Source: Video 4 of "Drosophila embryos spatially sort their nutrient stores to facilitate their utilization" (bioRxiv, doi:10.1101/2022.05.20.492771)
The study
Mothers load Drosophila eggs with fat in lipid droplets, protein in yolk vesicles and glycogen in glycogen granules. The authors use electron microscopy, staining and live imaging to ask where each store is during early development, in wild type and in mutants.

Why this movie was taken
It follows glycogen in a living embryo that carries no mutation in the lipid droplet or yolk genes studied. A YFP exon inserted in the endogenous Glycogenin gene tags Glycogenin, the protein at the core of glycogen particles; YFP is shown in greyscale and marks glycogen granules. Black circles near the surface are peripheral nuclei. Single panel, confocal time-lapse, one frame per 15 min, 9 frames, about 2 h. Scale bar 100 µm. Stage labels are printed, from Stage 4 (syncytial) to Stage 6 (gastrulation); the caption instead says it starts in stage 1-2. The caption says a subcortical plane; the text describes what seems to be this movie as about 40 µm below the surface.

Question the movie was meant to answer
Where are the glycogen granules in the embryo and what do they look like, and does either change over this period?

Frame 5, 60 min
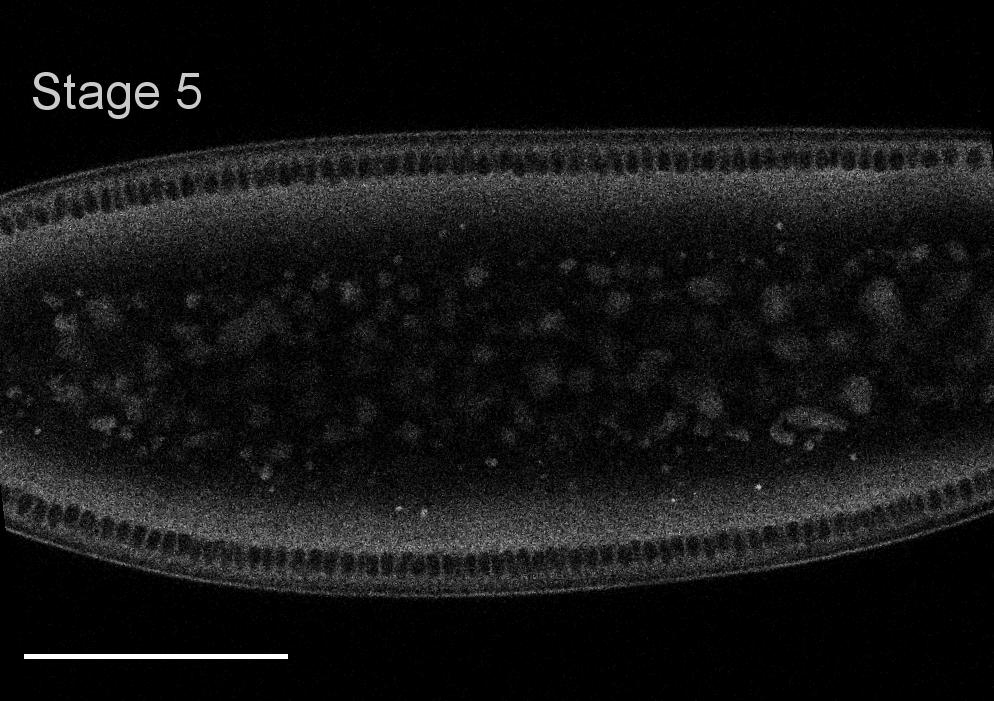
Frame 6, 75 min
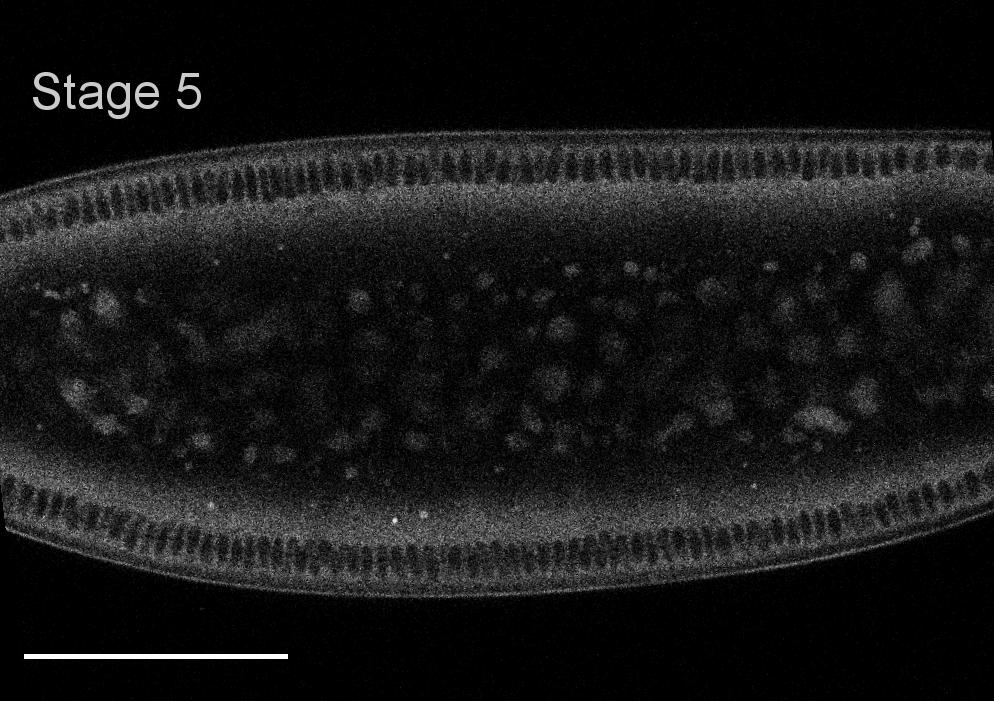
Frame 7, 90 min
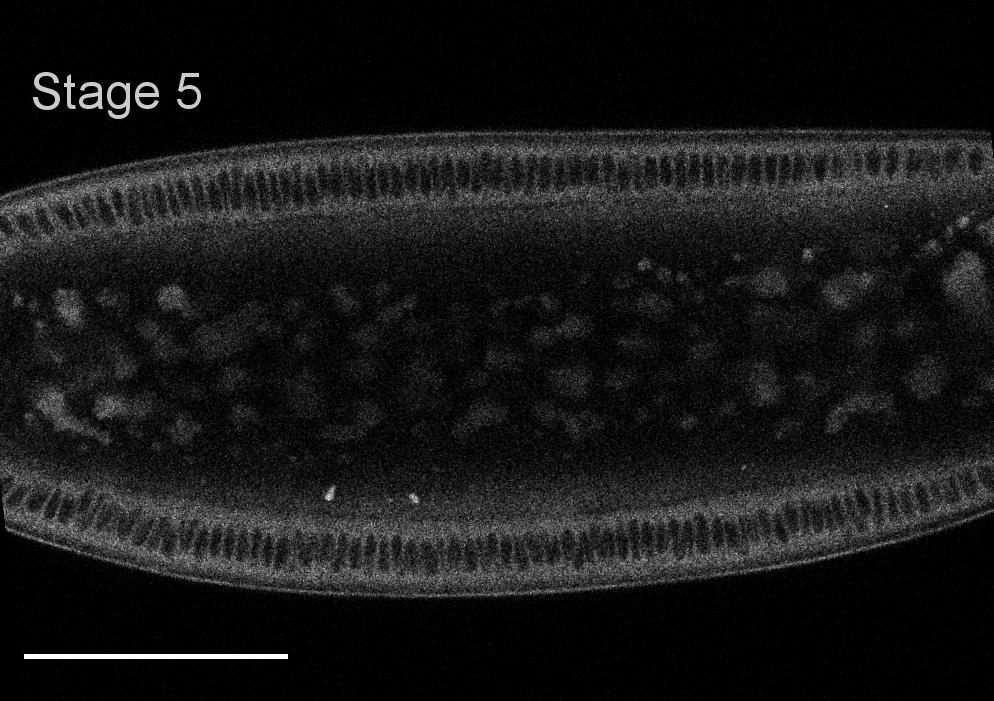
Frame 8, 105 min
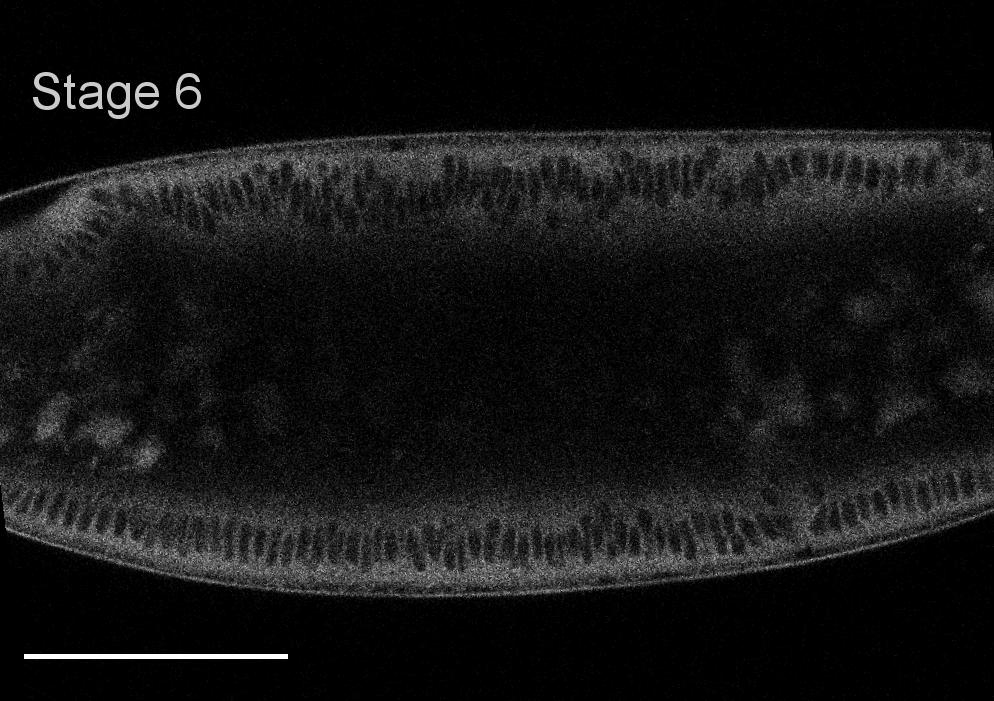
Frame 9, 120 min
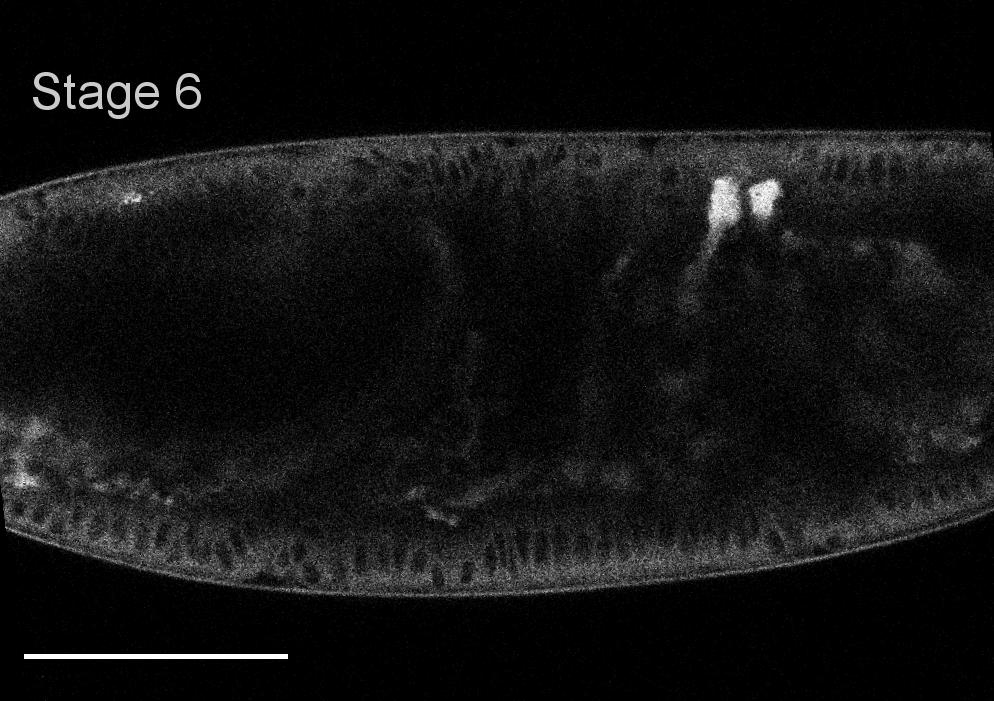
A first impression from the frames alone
Two very bright Glycogenin bodies appear at nuclear depth, one with a long inward tail. Seen: at 120 min two sharply bounded, near-saturated bodies (notes: about 11 µm wide, 14-20 µm long) sit between stretches of nuclei. One tapers into a tail about 30 µm long that fades into the yolk. Nothing comparable is there at 105 min, and earlier granules of similar brightness were much smaller. Inference: yolk glycogen was squeezed or drawn through a narrow space, such as a fold or under a locally thin epithelium, and stayed coherent while stretched. This reverses about an hour of separation between granules and the nuclear layer. Alternatives are less scattering over a thinned tissue such as future amnioserosa, glycogen-loaded cells seen in section, or a tear in the cell layer. Glycogenin crowding by compression could also add brightness.

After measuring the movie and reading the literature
Bright glycogen lobes appear beneath gastrulating cell layer
In the last frame of one fly-embryo movie, two large, bright patches of the glycogen marker appear just beneath the cell layer during gastrulation, most likely parts of the glycogen-filled yolk that now lie close to the surface; whether a fold pushed them there is untested.

What this finding most needs cannot be tested here: a second embryo, a z-stack, a membrane or yolk channel, and frames closer than 15 min. No other movie opened reaches gastrulation. The evidence is one pair of bodies, in 1 of 9 frames, in one embryo.

During cellularization, glycogen leaves the embryo's rim and fuses in the central yolk cell. In the last frame two bright Glycogenin bodies, about 12 x 23 and 13 x 15 µm, lie close to the surface, one with an inward tail of about 32 µm. Nothing comparable is in that window in the eight earlier frames, and no gain jump or splice was found. So the bodies are real signal.

Several parts of the description need correcting. They are barely clipped. They lie 20-42 µm from the outline, mostly beneath the nuclei. Their brightness is ordinary for that depth: 10 of 31 stage 4 objects in frame 2 are at least as bright as 200 grey, the bodies reading 211 and 221. Size and position are new, not intensity. The gap in the nuclear row is not special either, because nuclei become hard to detect along almost the whole flank (3 of 49 positions, against 45 of 49 in frame 7). Three smaller patches lie near the left end.

The best explanation is that lobes of the glycogen-filled yolk cell came to lie near the surface, where the microscope sees them brightly. The paper itself pictures a yolk cell with horns at stage 6 and with prongs and narrow necks at stage 9. The tail would be such a neck; its dimming fits depth but does not prove it.

Whether a fold squeezed or drew them out is inference, and measurements partly speak against it. At 105 min nuclei were displaced inward over much of this flank, not just here. Two breaks in the nuclear rows were visible by eye, yet only one has bodies 15 min later; the opposite site is dark. The main rival is that moving tissue changed what the plane cuts, with no outward flow. The paper says that later yolk-cell YFP looks brighter at the periphery 'due to optical sectioning'. Glycogen-loaded or dying cells, debris and autofluorescence remain possible.

The paper does not discuss the bodies, and its figure from this movie stops at late stage 5. Seven literature searches and five further papers opened gave no closer case. This is probably a live glimpse of known yolk-cell shape change.

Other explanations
(a) Change of section only (about 20%): tissue rolled or thinned, so the plane now cuts yolk that was already shallow elsewhere, without outward flow. For: the Fig. S2D legend says yolk-cell YFP looks brighter at the periphery 'due to optical sectioning'; nuclei largely vanish along the flank in frame 9, so the section or tissue changed widely. Against: none decisive; the clean window in frames 1-8 shows only that this plane lacked them. (b) Glycogenin-rich, dying or engulfing cells (about 12%): cell-like size, two bodies. Against: long tail; TEM in the paper puts stage 7 glycogen in the yolk cell. (c) Debris, tear, leakage, phototoxicity or autofluorescence (about 8%): last frame, one channel. Against: outline intact. (d) Concentration of Glycogenin by compression (about 2%): not needed, since brightness is matched in stage 4.

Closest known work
Nearest: the source preprint (opened; Figs 1A,C, 4A, 4B, S2B, S2D): same yolk cell thrown into horns, prongs and necks from stage 6 to 9. What differs: fixed or other stages and labels; left as new is only one live Glycogenin-YFP frame with two large shallow bodies. PMC12527948 (opened, passages): cephalic furrow mechanics, initiator cells move into the yolk; no glycogen or yolk lobes in the passages. PMC10449164 (opened, passages): follow-up, glycogen goes to the yolk cell. PMC12527943 (opened for 'yolk'): only methods and references matched. PMC3817131 (opened, passages): amnioserosa flattens during gastrulation. PMC4197698 (opened): no match for Glycogenin, glycogen or yolk. Seven searches returned no title or opening on glycogen lobes at gastrulation.

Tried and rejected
Clipping or gain jump: rejected. Exceptional brightness: rejected at matched depth. Nuclear depth: mostly rejected (20-42 µm). A nuclear displacement specific to the body site: my first trace suggested it; the wider trace shows displacement over much of the flank, so I withdraw it as localising evidence. Bodies at the opposite break: looked for, absent. Precursor in this plane: absent in frames 1-8. The lower-flank nuclear trace in a check hit its search limit and is not used. Naming the fold: not possible, polarity unlabelled. Other movies: none reaches gastrulation.

